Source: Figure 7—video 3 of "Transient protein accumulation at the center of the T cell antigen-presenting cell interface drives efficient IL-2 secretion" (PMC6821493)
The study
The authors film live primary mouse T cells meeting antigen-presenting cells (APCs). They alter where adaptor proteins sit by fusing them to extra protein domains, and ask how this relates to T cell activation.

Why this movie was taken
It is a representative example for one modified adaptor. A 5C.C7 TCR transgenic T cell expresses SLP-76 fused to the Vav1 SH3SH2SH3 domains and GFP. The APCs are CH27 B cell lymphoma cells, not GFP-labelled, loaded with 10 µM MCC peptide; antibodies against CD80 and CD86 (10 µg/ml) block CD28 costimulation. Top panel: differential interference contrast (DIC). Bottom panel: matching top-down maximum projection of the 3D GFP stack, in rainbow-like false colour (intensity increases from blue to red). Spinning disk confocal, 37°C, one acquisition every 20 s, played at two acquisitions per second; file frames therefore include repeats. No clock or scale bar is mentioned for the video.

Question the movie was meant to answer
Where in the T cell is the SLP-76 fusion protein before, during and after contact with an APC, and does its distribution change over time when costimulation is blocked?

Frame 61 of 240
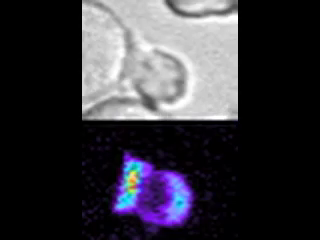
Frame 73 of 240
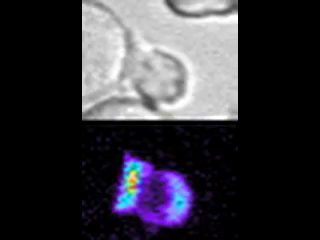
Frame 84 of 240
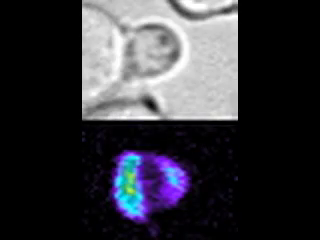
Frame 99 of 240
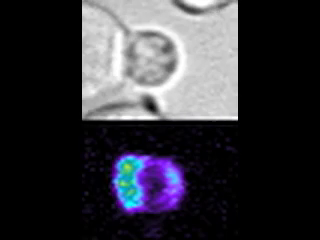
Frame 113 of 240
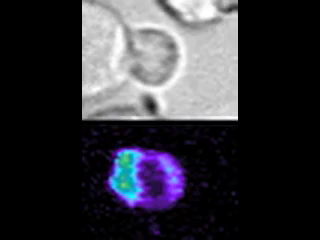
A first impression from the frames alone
The central SLP-76 accumulation seems to split and move outward to the contact's ends. Seen: at first tight coupling the brightest signal is one central ridge with two closely spaced maxima (61–73). The maxima are still close at 80–87. They then lie well apart near the upper and lower contact (94–120) and end as two accumulations with a thin middle (140–160). By eye their separation grows or holds at every acquisition, even while the contact itself shortens between 84 and 99. The notes describe each pattern singly, not as one outward progression. Established: in planar synapses, TCR/SLP-76 microclusters usually form peripherally and move inward with actin flow. Inference: outward splitting would be the opposite, and would fit SLP-76 following an expanding or hollowing actin zone, or loss from the centre with fresh binding at the margin. At 20 s spacing, identity of the maxima between acquisitions is assumed, so loss plus new assembly is as likely as movement.

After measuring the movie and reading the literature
Adaptor protein leaves the contact centre within a minute
In the one T cell filmed, an engineered form of the adaptor SLP-76 first piles up in the middle of the contact with a B cell and then evens out towards the contact's ends within about one to two minutes, a change of pattern the authors already plot; the movie cannot show whether the protein itself travels outward.

What cannot be tested comes first: whether SLP-76 molecules travel, whether the end spots form a ring, and whether actin carries them. These need photoactivation, the raw 3D stack and an actin marker.

What is seen, in one couple: when the T cell locks onto its B cell, the Vav1-fused SLP-76 is concentrated in a central ridge. Over the next 120 s, seven acquisitions, the centre-to-end ratio runs 1.70, 1.65, 1.48, 1.05, 1.11, 0.93, 0.81, and it falls against both the top and the bottom end. The direction holds in four colour calibrations and three band depths, although the centre-to-shoulder trend is weak in the thinnest band. The switch comes when the contact is shortest, and whole-cell signal falls only about 10%, so stretching and bleaching do not explain it. The end-weighting is transient: afterwards the ratio wanders between 0.83 and 1.20.

Two maxima moving apart is not established. The first pair sits within one ridge, 7 display pixels apart. At frames 91-105 there are three maxima, one central, so the later pair is not demonstrably the earlier pair. Spacing grows overall, with one backward step. Mean end intensity hardly rises, yet summed end signal does rise because the contact lengthens; the balance depends on the unknown colour scale. Transport and replacement are therefore not separated. A neighbouring cell near the lower spot and a focus change are further cautions.

One of four other movies repeats the early fall: unmodified SLP-76, full stimulus, 1.72 to 0.82. SLP-76 V3 shows no trend. LAT Vav stays mostly central with a slight drift at one depth. Grb2 Vav starts flat.

The biology is ordinary for this system. Figure 7B plots, for this construct and condition, central accumulation collapsing as diffuse/lamellal and then peripheral appear, beside stills of this very cell; the 1:00 still already has two maxima. The isolated Vav1 domain follows the same early central, then diffuse/lamellal course under full stimulus. The Discussion says SLP-76 and Vav1 leave the centre for a lamellal actin network. The nearest earlier paper says SLP-76 moves completely from centre to lamella within one minute and contrasts this with inward movement on planar surfaces; low-dose jasplakinolide impairs that second phase and spares the first. Outward cluster movement has been tracked for TCR on bilayers.

I did not find peak spacing in the paper. One projected couple at 20 s intervals does not turn it into a new process. I leave 6% for true outward transport as a novel result.

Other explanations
Two levels: description and mechanism.
(a) Mechanism, physical outward transport of the first two clusters: about 8%. For: spacing grows; summed end signal rises; outward TCR clusters exist in primary T cells on bilayers. Against: three maxima at acq 7, first pair close to the sampling limit, no cluster followed.
(b) Mechanism, central dissociation with retention or new binding at the margins: the usual alternative, perhaps 60%; inference, no direct test. The remaining third is a mixture, or cannot be assigned.
(c) Projection, focus or shape effect as the main cause: about 10%. For: edge-on maximum projection with 1 µm z steps; DIC focus changes at acq 9-10; contact tilt varies from -16 to +5 degrees. Against: the switch at acq 8 precedes the clear focus change and holds across depth and colour scale. Raw stack needed to exclude it.
(d) Second contact with the lower neighbouring cell as the cause of the lower spot: about 15%. For: the spot lies near that cell at acq 10-12. Against as a full account: centre/top alone falls from 1.57 to 0.81.
(e) Central invagination: under 5%; almost absent in the paper's curve for this condition.
(f) Bleaching: rejected as the cause.

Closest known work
Nearest: PMC4523204 (passages read). Same cells, APC and peptide dose; SLP-76-GFP, after peak central enrichment at tight coupling, 'moved completely to lamellal accumulation within one minute', contrasted with inward microcluster movement on planar substitutes. Differs: unmodified SLP-76, full stimulus, no peak spacing.
PMC4523178 (passages read): low-dose jasplakinolide cuts lamellal SLP-76 from 60 to 18% at 1 min, leaving the earlier central phase intact. Same sequence with an actin drug test.
PMC12936205 (passages read): about 40% of motile TCR clusters move outward, on actin waves, in primary T cells. Differs: TCR, bilayers, real tracking.
PMC6624021 and PMC4448150 (abstracts only): LAT condensates containing SLP-76 move radially; actin is reduced across the CTL synapse within 1 min.
Left as new: only a peak-spacing series for one couple, which does not establish a new process.

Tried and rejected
Bleaching and stretching alone. Colour-map and band-depth choice: direction holds, but the 12 px centre/shoulder trend is weak. Lower neighbour as sole cause (the top half shows it too). Following the two first maxima failed at acquisition 7. Mass balance depends on the unknown colour scale and settled nothing; my earlier lean towards central loss, based on mean intensity only, is withdrawn. The colour inversion left a median residual of about 15-17 RGB units. Contact lines in the other movies are automatic and rougher. One run failed from a script error and was repeated.

